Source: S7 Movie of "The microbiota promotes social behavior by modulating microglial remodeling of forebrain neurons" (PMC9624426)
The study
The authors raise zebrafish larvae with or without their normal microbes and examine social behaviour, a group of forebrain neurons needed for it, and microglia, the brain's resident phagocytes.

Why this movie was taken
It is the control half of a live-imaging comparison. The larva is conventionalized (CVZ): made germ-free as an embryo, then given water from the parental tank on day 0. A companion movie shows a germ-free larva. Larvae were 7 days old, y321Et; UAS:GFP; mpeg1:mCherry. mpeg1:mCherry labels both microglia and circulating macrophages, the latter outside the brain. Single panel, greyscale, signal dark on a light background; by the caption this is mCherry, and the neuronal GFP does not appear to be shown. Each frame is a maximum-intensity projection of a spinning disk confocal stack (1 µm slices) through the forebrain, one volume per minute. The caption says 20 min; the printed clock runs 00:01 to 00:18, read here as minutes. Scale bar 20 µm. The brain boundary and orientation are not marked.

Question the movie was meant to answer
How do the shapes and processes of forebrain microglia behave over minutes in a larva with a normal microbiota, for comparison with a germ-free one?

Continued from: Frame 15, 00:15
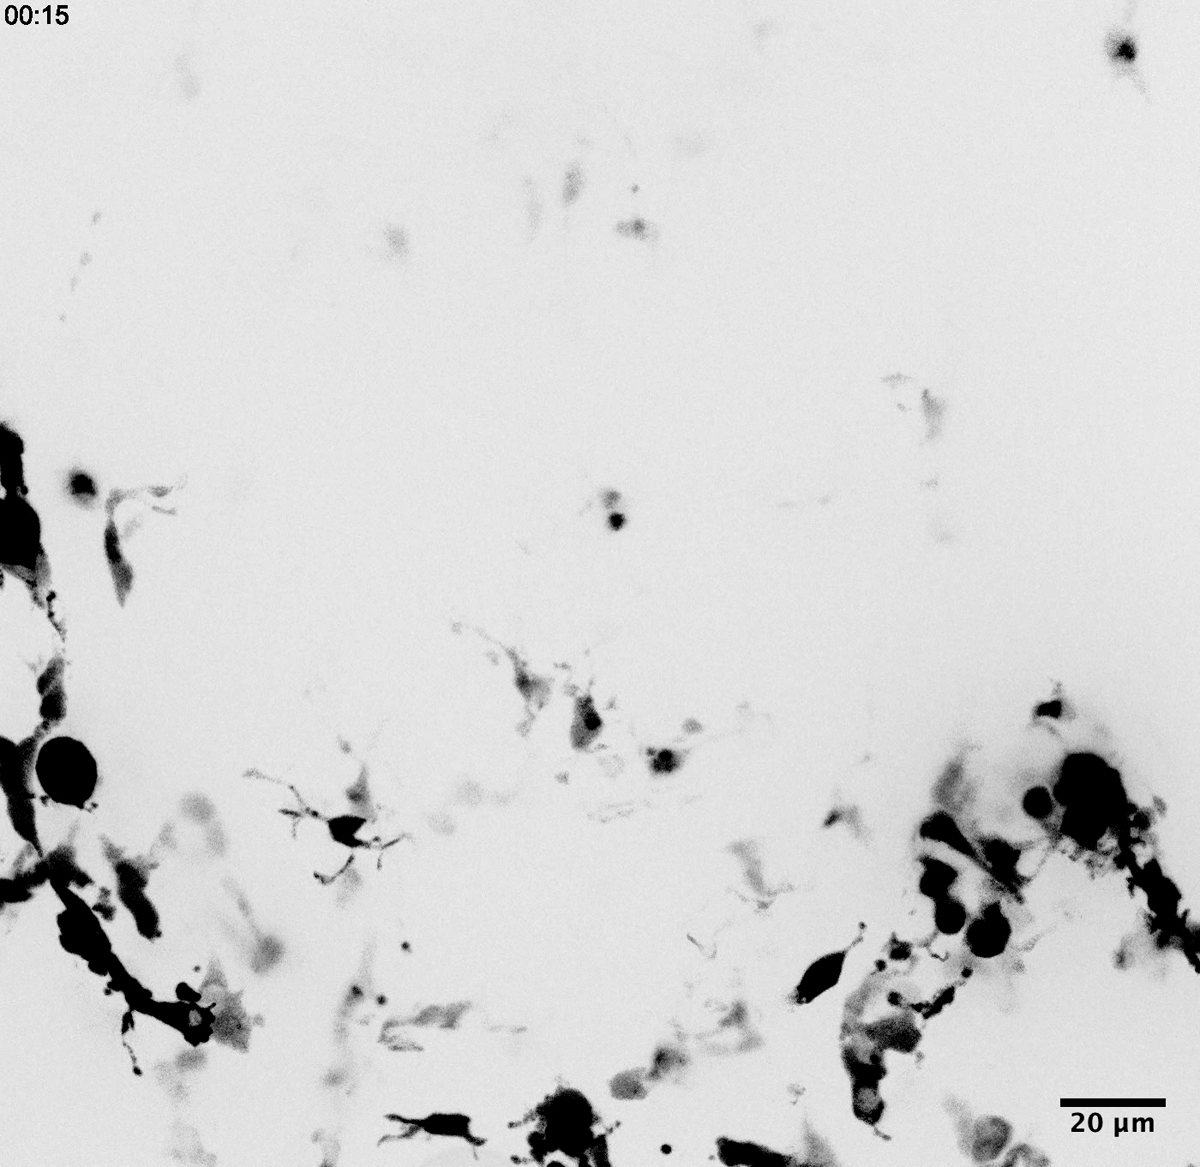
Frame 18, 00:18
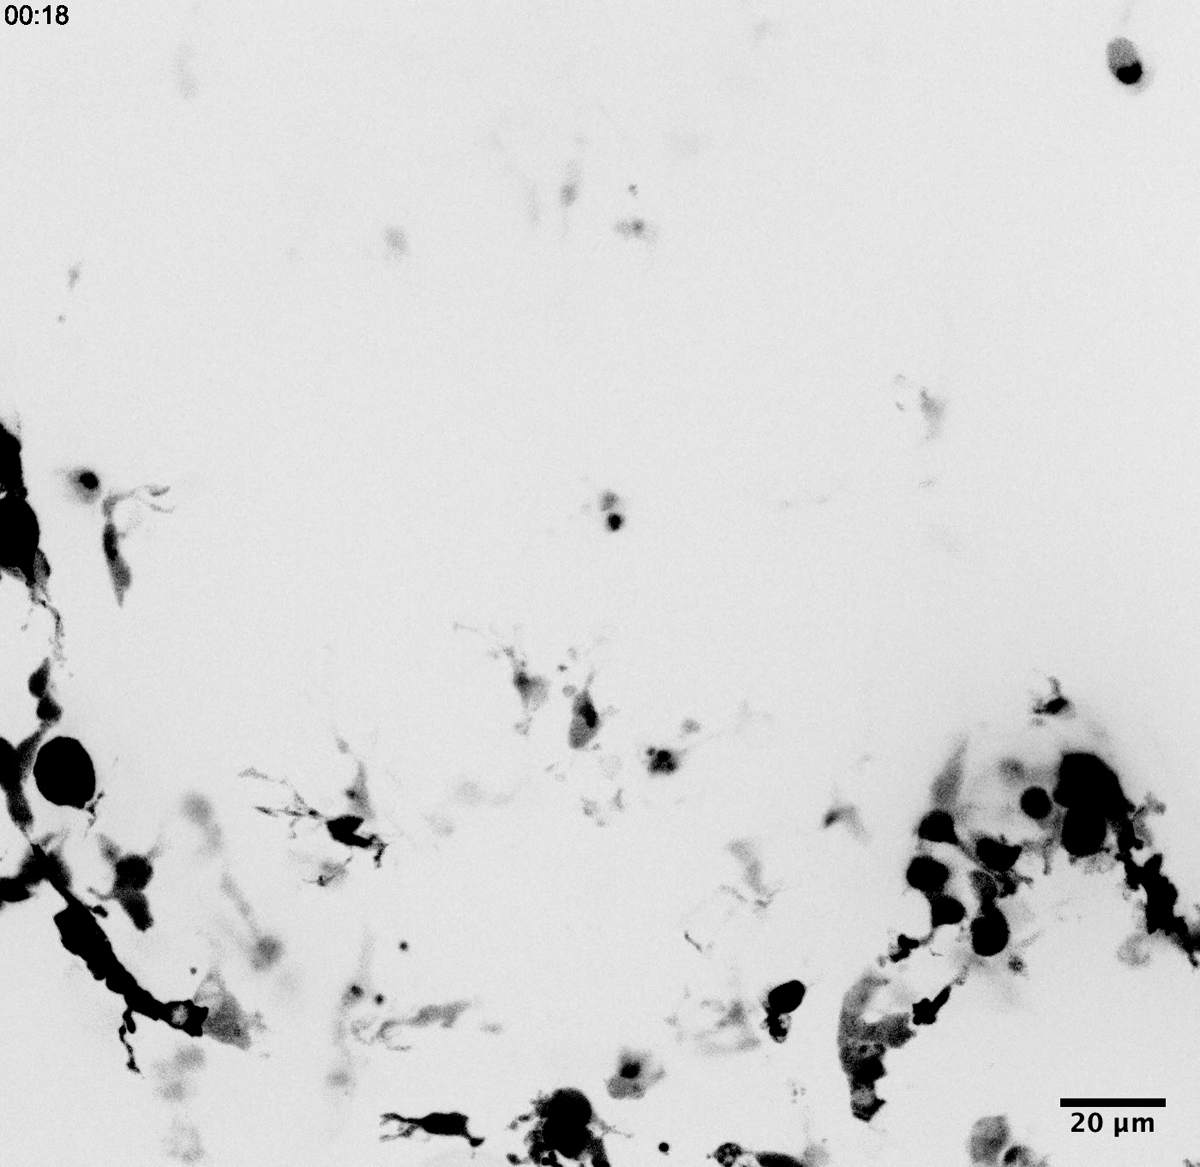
The probable macrophage beside the right-hand cluster keeps its new polarity, which supports the 00:15 reading of a real turn. Its knobbed tail is drawn in by 00:17, probably by rear contraction, while the body advances about 3 µm per minute. A pale, ruffled foot appears at the front by then, and a minute later it is a dense, lobed knob pointing downward, as if the cell is changing heading again.

The dense lower-centre body moves about 6 µm farther by 00:17, then slows, and now overlaps the second pale cell, which has kept its place since 00:01. Two cells meeting, one on top of the other, or an engulfment would all look like this in projection. A cluster ring visible at 00:16 opens within a minute, whereas the pale spot in the left-hand chain stays about 3 µm wide.

The branched lower-left microglia redistributes its arms around a fixed soma: left-hand branches extend by about 4 µm while right-hand ones shorten into a hooked tuft and the lower arm fades, perhaps partly out of depth.

The uncertain cell near the upper right edge becomes a smooth oval with a dense cap. Its pale part still carries label and a similar pale-and-dense split was visible at 00:02 to 00:06, so a thin, spread region of cytoplasm is as likely as a vacuole.

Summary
Microglia survey the larval forebrain by growing and retracting processes, probably through actin and microtubule turnover, while their somata mostly stay in place. From 00:01 to 00:18 the branched cell in the lower left interior kept its soma within about 1 µm. Its arms forked, shortened and re-extended, usually by a few micrometres within minutes and once by about 6 µm in a single minute. The elongated left-edge cell kept one hooked arm throughout but changed its tips. A small central cell slid its dense body about 6 µm past its own pale lobe by 00:08, then stayed put.

The peripheral cells, probably macrophages outside the brain, ranged from stationary round bodies to crawlers. One beside the right-hand cluster extended and then flowed into its arm (00:07–00:09), pulled in its rear and stalled (00:10–00:12), reversed (00:15) and continued that way (00:18). Several rings in the cluster opened or broke up within minutes. One 8 µm ring lost its rim while the clear space inside remained, so thin sheets between neighbouring cells probably made it. A pale spot inside a cell of the left-hand chain lasted throughout and widened to about 3 µm at 00:14; it is the better candidate for a vacuole or phagosome.

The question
The movie answers the descriptive question partly. In this conventionalized larva, probable forebrain microglia have compact somata, often with fine, forked processes, and they remodel the tips from minute to minute while keeping a few main arm directions. The branched lower-left cell shows this best at 00:01, 00:06, 00:09 and 00:18; the left-edge cell supports it. This matches wild-type zebrafish microglia elsewhere, which have nearly immobile somata and constantly moving processes (PMC6855094).

Many interior cells are too faint to trace, so reliable evidence comes from a handful. The projection hides movement in depth, the brain boundary is unmarked and mpeg1 does not separate microglia from macrophages. In the companion germ-free movie, branched cells also reshape arms over minutes, so motion alone does not separate the two. With one larva in each, the movies cannot show that microbes cause any difference.

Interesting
1. Small central cells contain dense, rounded bodies that last from 00:01 to 00:18, one cell holding two or three. They could be phagolysosomes, since some red fluorescent proteins accumulate in lysosomes (PMC10085801), and would suggest recent engulfment. Confidence is low, because compact lobes could look the same. A lysosomal dye with labelled neurons or apoptotic cells would test this.

2. The dense lower-centre body travels about 23 µm from 00:09 to 00:18, half of it between 00:13 and 00:14. It leaves one pale cell behind and ends over another that was there from the start. This could be contact, engulfment or passage at another depth. The approach is fairly clear, its meaning is not. Single-slice analysis and photoconverting one cell would separate these.

3. The crawling macrophage turns its former rear into a new front between 00:11 and 00:15, without an obvious obstacle. I am confident of the reversal, but whether it is spontaneous or guided is unknown. Actin and myosin reporters expressed in macrophages would show whether protrusion and contraction swap ends, and longer imaging with labelled vessels would show whether local structures guide the turns.

